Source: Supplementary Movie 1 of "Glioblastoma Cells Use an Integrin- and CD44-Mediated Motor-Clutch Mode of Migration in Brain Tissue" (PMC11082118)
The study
The authors place human glioblastoma cells (the U251 line and low-passage patient-derived xenograft, PDX, lines) on 300 µm thick living slices of normal mouse brain, let them enter the tissue overnight, and film them by confocal microscopy to test which of several proposed mechanisms of migration they use.

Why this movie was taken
It is an example of a PDX cell (line GBM44) near blood vessels; no drug treatment is mentioned. Green is the glioblastoma cells (the study used GFP-actin or a green membrane dye; which one applies here is not stated, probably the dye). Magenta is fluorescent isolectin B4, added to stain the vasculature; captions of other movies in the set say microglia also appear in magenta. Single panel, two colours merged. Images in the study are generally maximum projections of z-stacks, typically 8 to 9 planes 10 µm apart, taken every 10 min. The printed clock runs from 0 to 380 min over 39 frames. Scale bar 50 µm.

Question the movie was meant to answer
As a glioblastoma cell migrates in brain tissue, does the nearby vasculature move or deform, and if so in which direction relative to the cell and its leading edge?

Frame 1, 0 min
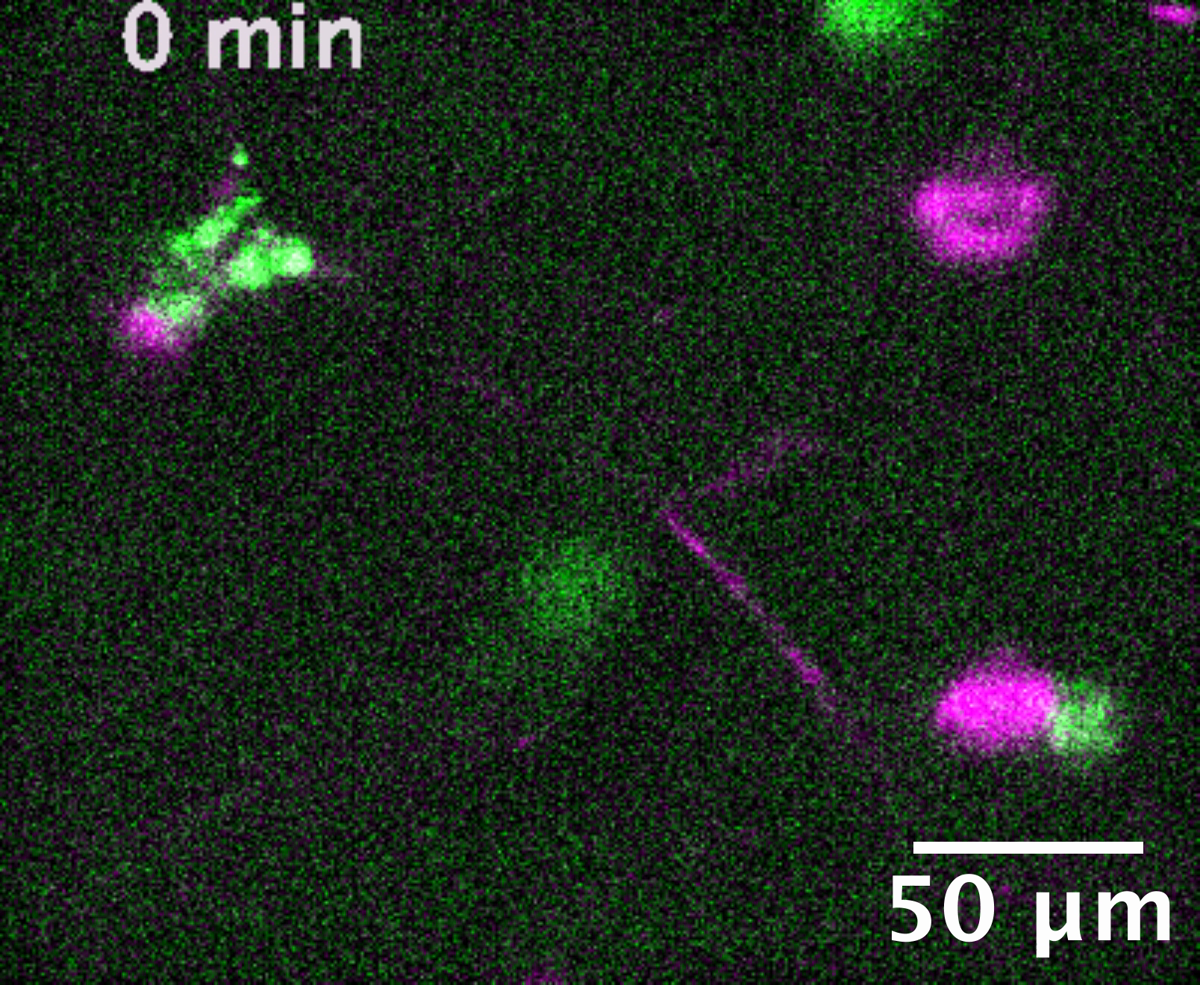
A human glioblastoma cell invading brain has to move through crowded tissue, and capillaries are among the structures it can follow or grip. Isolectin B4 binds sugars on endothelium and is a standard vessel stain in such slices (PMC6818150), but it also marks microglia. In this slice the vessels carry no blood flow, so a capillary can serve as a compliant strain gauge. If the cell pulls through adhesions coupled to actomyosin (a motor-clutch), vessel ahead of it should be drawn toward its leading edge; if it advances by pushing, vessel ahead should be displaced away.

At the start, a thin, nearly straight isolectin-positive strand, probably a capillary, runs about 60 µm and meets a fainter branch at a sharp corner. The closest tumour cell is a dim, blurred, roughly rounded body beside that corner, probably lying out of focus, with no clear leading process, so neither contact nor polarity can be judged. Farther away, a bright, granular tumour-labelled cell extends short arms, one toward the strand, and a faint isolectin dash lies between that arm and the corner, so the strand may continue toward it. Isolectin overlaps this cell, but it also overlaps most tumour-labelled cells in the study's other movies, so overlap alone does not make it a microglia. The compact isolectin bodies, 25–30 µm across, could be rounded microglia or vessels cut across; one abuts a tumour-labelled body. One frame cannot show whether the corner is native anatomy or already under tension, so it sets the reference for later displacement.

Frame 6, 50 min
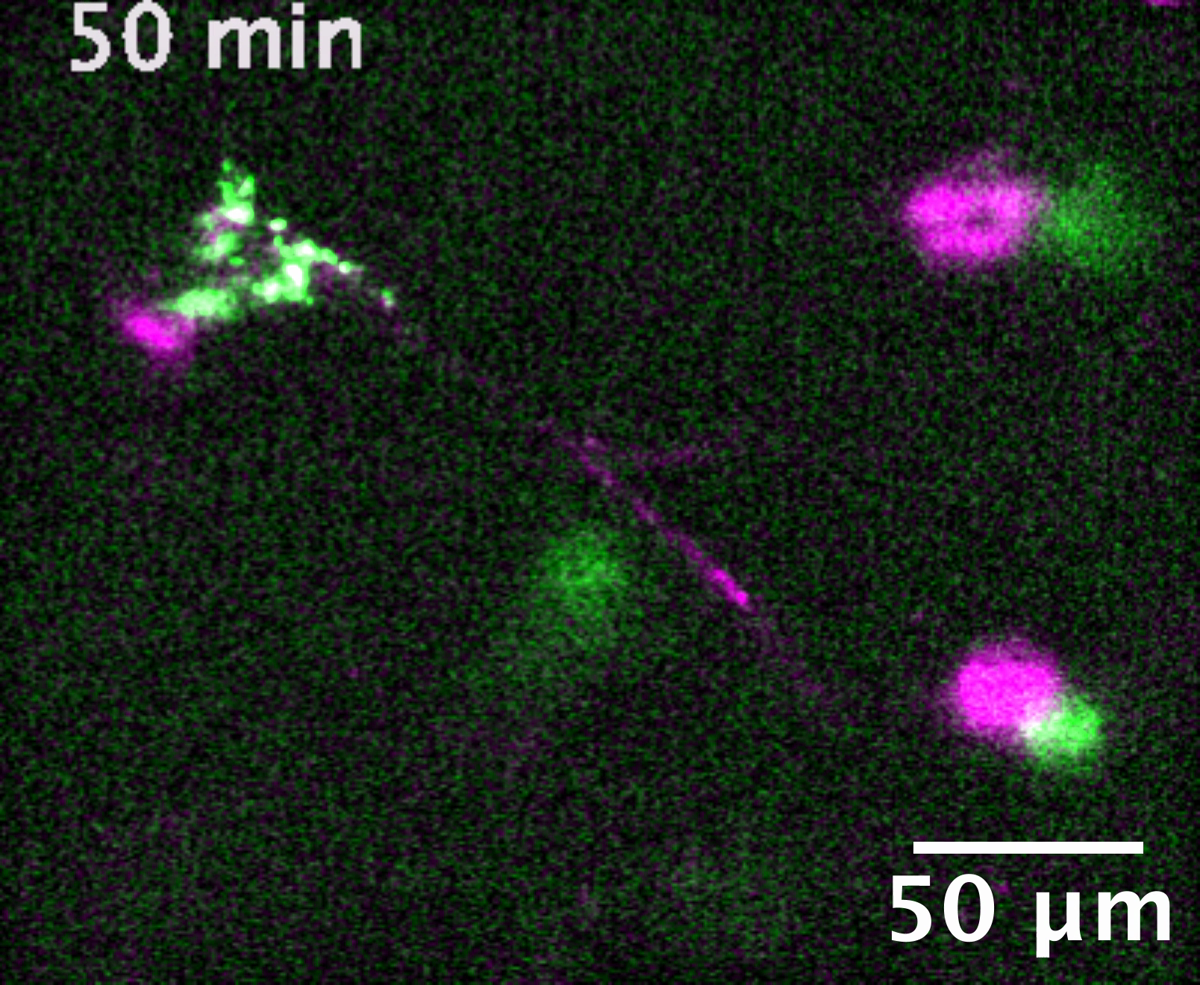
The capillary is being drawn toward a tumour cell, which favours pulling over pushing. Its branch point and the bright stretch beyond it both slide about 20 µm along the strand toward the granular tumour-labelled cell, steadily, at roughly 0.4 µm/min. The distance between them hardly changes, so this segment translates rather than stretches, while the side branch shifts and swings. The larger isolectin bodies stay nearly in place, which argues against slice drift. In other work, U251 cells in mouse brain slices pulled vessels toward their leading edge at about 0.25 µm/min on average, one at 0.4 µm/min, and pushed them more rarely and more slowly (PMC6818150), so this speed fits traction.

That cell meanwhile sends a thin, beaded process toward the vessel, and a faint isolectin strand now links the two. Probably, adhesions on the process grip the vessel and actomyosin reels it in, though neither is labelled.

After 20 min, a rounded tumour cell skirts a stationary isolectin body at about 2–3 µm/min, then dims. It may be only loosely attached, since the body is not displaced.

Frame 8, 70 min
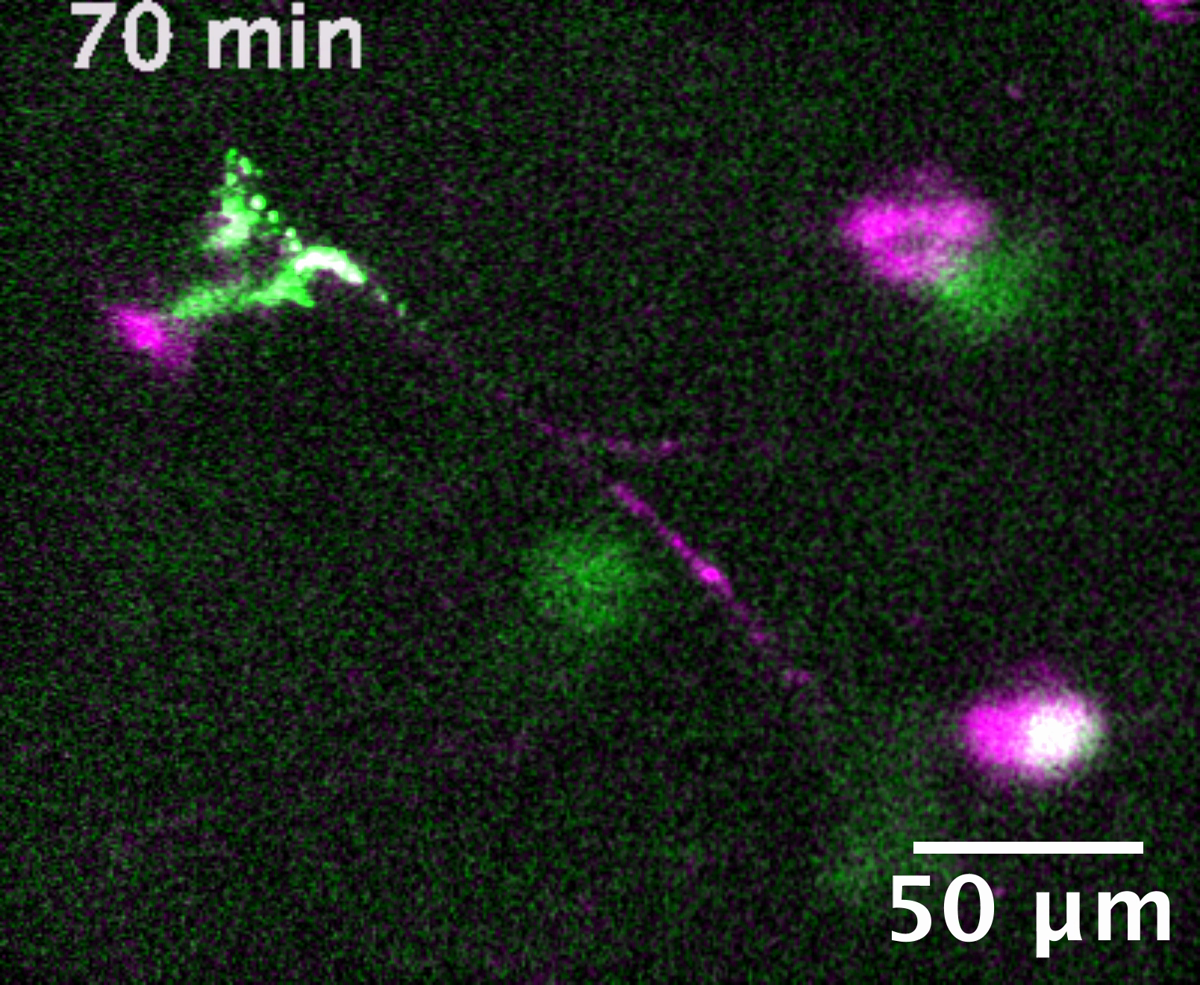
The strand keeps moving toward the granular tumour-labelled cell, but unevenly: its bright spot shifts about 5 µm by 60 min and then pauses, while the branch point goes about 10 µm, mostly in the same ten minutes. The distance between them grows by roughly a tenth and the junction thins to a gap, so the strand may now be stretching, or slipping out of focus there.

The cell gathers its granules into a continuous arm and a dense crescent facing the strand. Its beaded process shortens, then reaches about 10 µm past its earlier limit, probably probing or re-gripping.

The compact isolectin bodies now move in different directions, still unlike drift. One travels about 13 µm with a tumour-labelled body shifting around it; the other comes to cover its tumour-labelled neighbour almost completely, through stacking in depth or possibly engulfment. They now look more like microglia than fixed vessel sections. The granular cell also overlaps isolectin strongly, but so do most tumour-labelled cells in the study's other movies; a microglia that has taken up tumour label is therefore possible here but not favoured.

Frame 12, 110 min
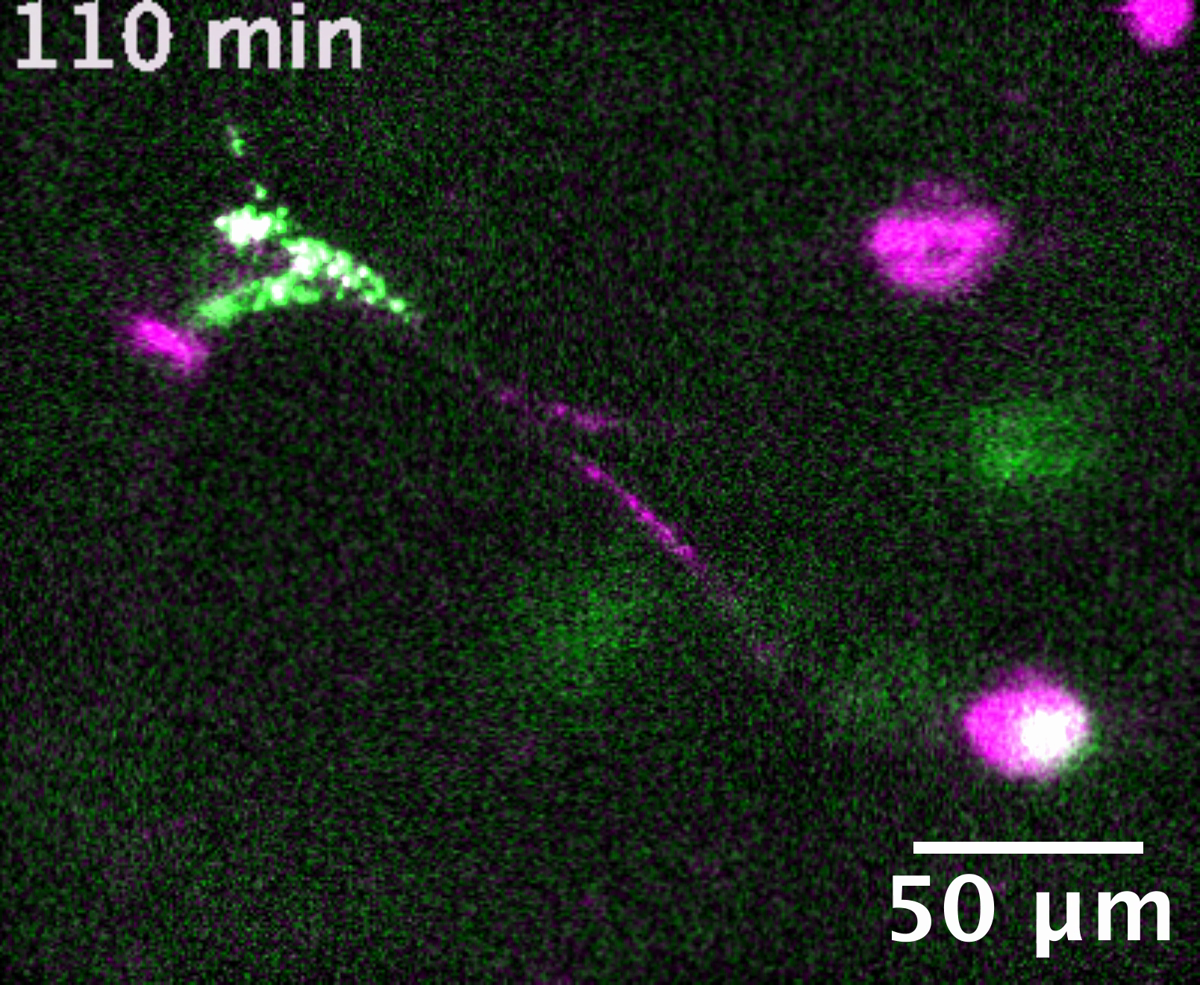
The strand is reeled in as a pulse followed by a near stall. Its near part comes about 11 µm toward the granular tumour-labelled cell by 90 min, then only 1–2 µm more, while its far end lags, creeping about 5 µm in each half of the interval. A pull that shows first near the cell and later at the far end fits traction transmitted along a compliant strand. Both ends finish about 10 µm closer, so the net result is translation, which weakens my suggestion of stretch. The side branch swings further into line with the pull.

The cell's thin beaded process thickens into a solid arm, while its tip barely advances. The isolectin body behind the cell also creeps about 5 µm toward it. Inward movement from both sides fits a contractile cell gripping both, probably through actomyosin, which is not labelled. The large isolectin bodies do not share this motion.

The rounded tumour cell separates from its isolectin neighbour, covering about 20 µm between 80 and 90 min, then slows and dims. The neighbour does not follow, which suggests weak adhesion. The rounded cell beside the strand fades and shifts away from the granular cell, so it is not dragging the strand along with it.

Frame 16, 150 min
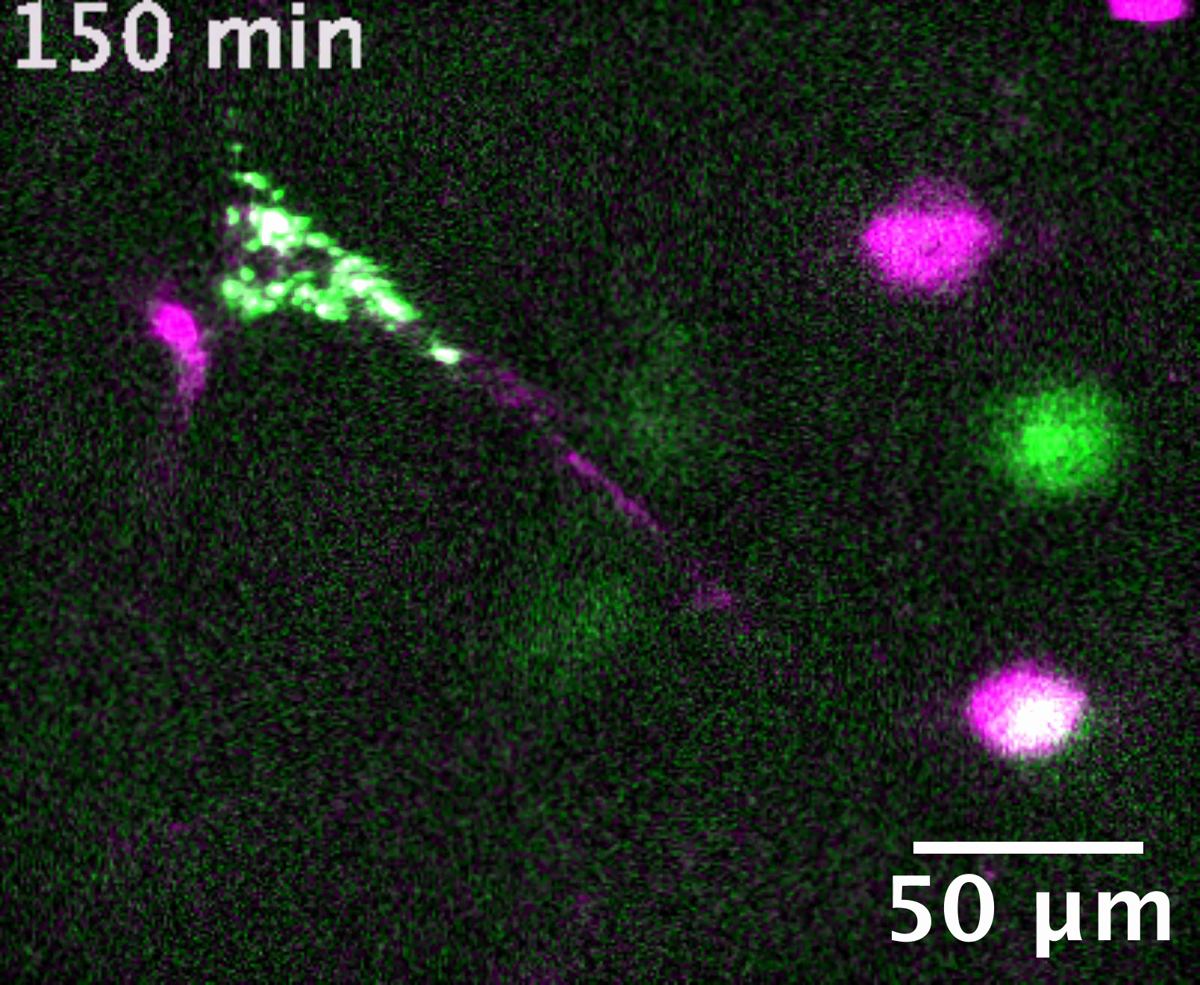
The granular cell keeps pulling the strand in, and the pull is somewhat faster again. The strand's far spot comes about 15 µm along its axis toward the cell in 40 min (near 0.4 µm/min), while the large isolectin bodies shift about 3 µm or less. The side branch folds against the main strand, as a flexible branch would when drawn lengthwise.

The cell is also polarising. Its tip advances about 10 µm toward the strand, while the strand comes the other way, so the gap of about 20 µm between tip and folded branch closes to a few micrometres by 150 min. Its rear arm meanwhile shortens and leaves a gap from the isolectin body behind. This suggests that the front holds and the rear releases, and it weakens my idea that it grips both sides. A leading edge advancing as the strand approaches fits a motor-clutch better than pushing, although a microglia retracting its own isolectin-positive process could look similar.

Another rounded tumour cell passes beside the strand at about 1.5 µm/min, then fades. The strand neither follows nor deflects, so this cell is probably not the one pulling it.

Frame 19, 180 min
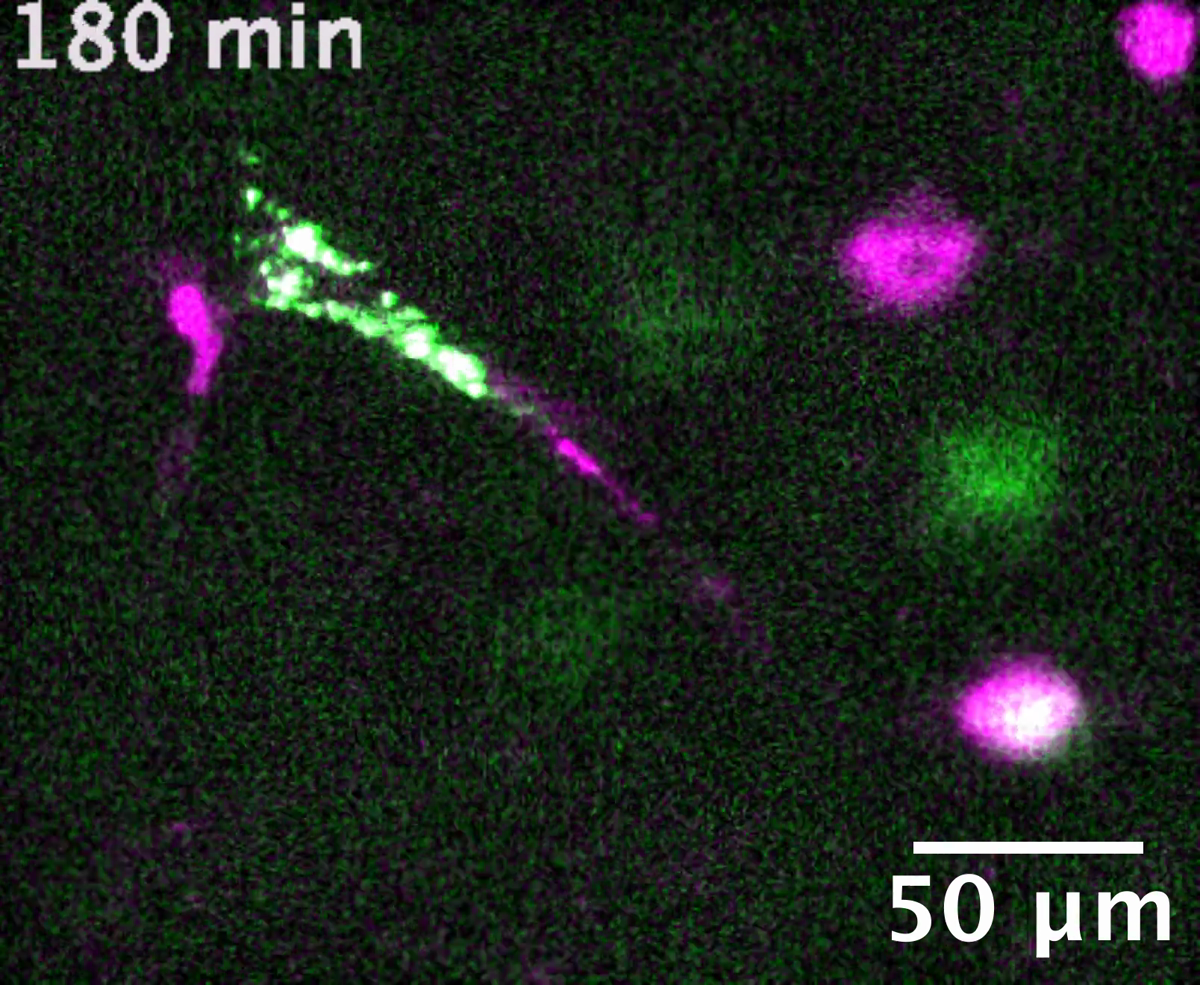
The granular cell now does most of the moving and makes contact with a strand that has nearly stopped. Its tip gains about 10 µm, mostly by 160 min, and its rear roughly as much, while its triangular body narrows and granules crowd into the leading arm. By 180 min a thin labelled extension of the tip runs alongside the folded side branch to the strand's bright segment. The far spot shifts only about 2 µm and the near part about 1 µm, no more than the larger isolectin bodies, which move about 2–5 µm. A motor-clutch would allow this: probably the strand has become taut or anchored enough that traction hauls the cell forward. The strand is not displaced ahead of the advancing tip, which gives no support to pushing.

Behind it, the isolectin body follows by about 5 µm without keeping up. That suggests incomplete rear release or drag through surrounding tissue, tempering my earlier view that the rear had let go.

The rounded tumour cell jumps about 17 µm toward the strand in the last ten minutes and dims, again without deflecting it.

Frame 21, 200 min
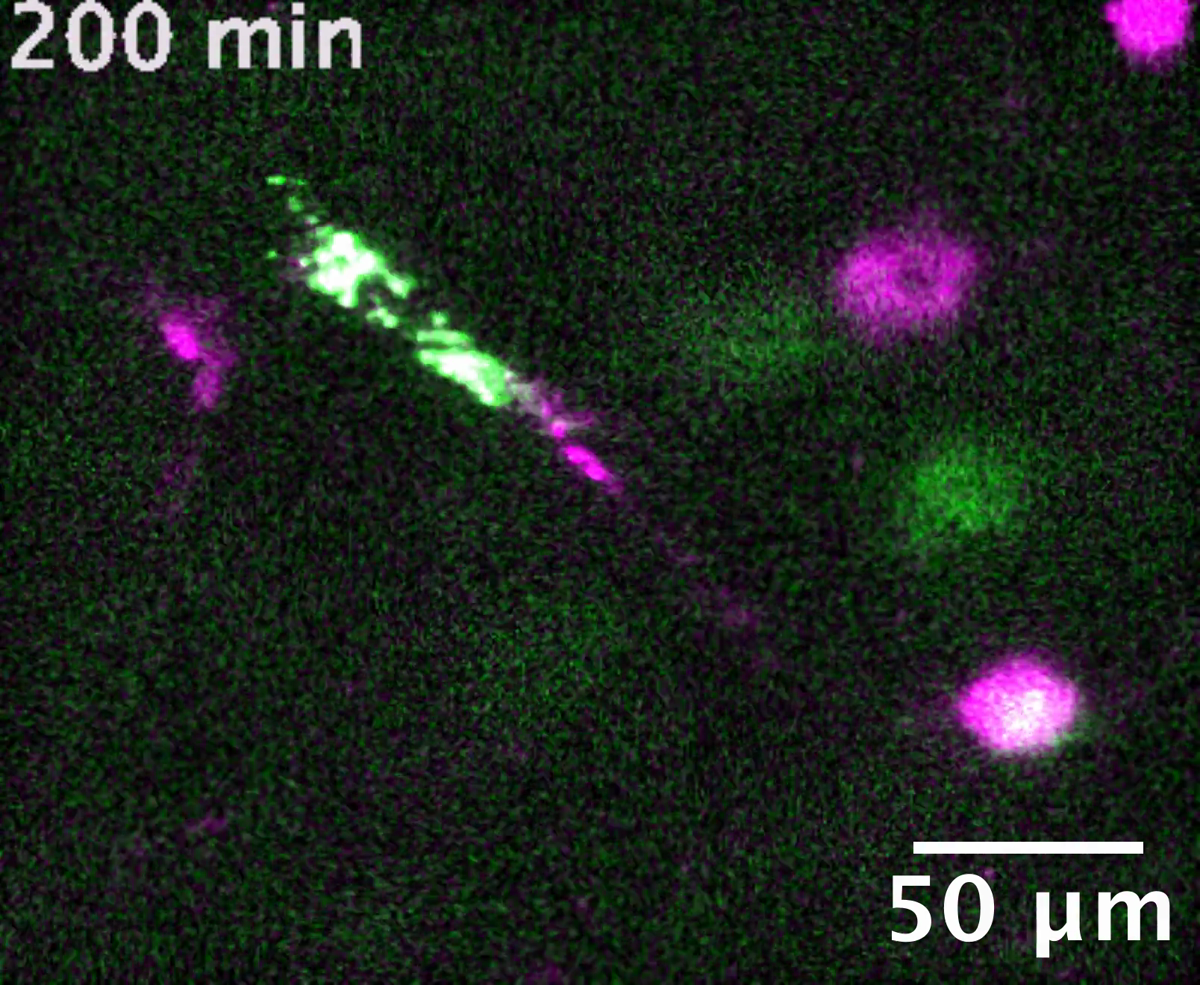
The granular cell takes a step in two phases: its front advances, then its rear catches up. The tip gains about 7 µm along the strand in the first ten minutes, then holds or slips back slightly, while the rear granules contract into one compact mass and move about 8 µm forward, mostly in the second. The granule-poor stretch between may hold the nucleus. This sequence fits grip at the front followed by actomyosin contraction and rear release. The isolectin body behind fades and does not follow, so the cell has probably let go of it.

The strand no longer moves as one piece. As the front advances onto it in the first ten minutes, its bright near part shifts about 6 µm away while the faint far spot still comes in by about 2 µm. In the next ten, the near part returns about 4 µm and the far spot moves about 8 µm away. The first shift could be local pushing or bunching by the advancing tip; the second could be elastic recoil after some clutches slip. The other isolectin bodies shift up to 5 µm in differing directions, so local tissue movement or focus may contribute. My taut-anchor explanation at 180 min is therefore less secure.

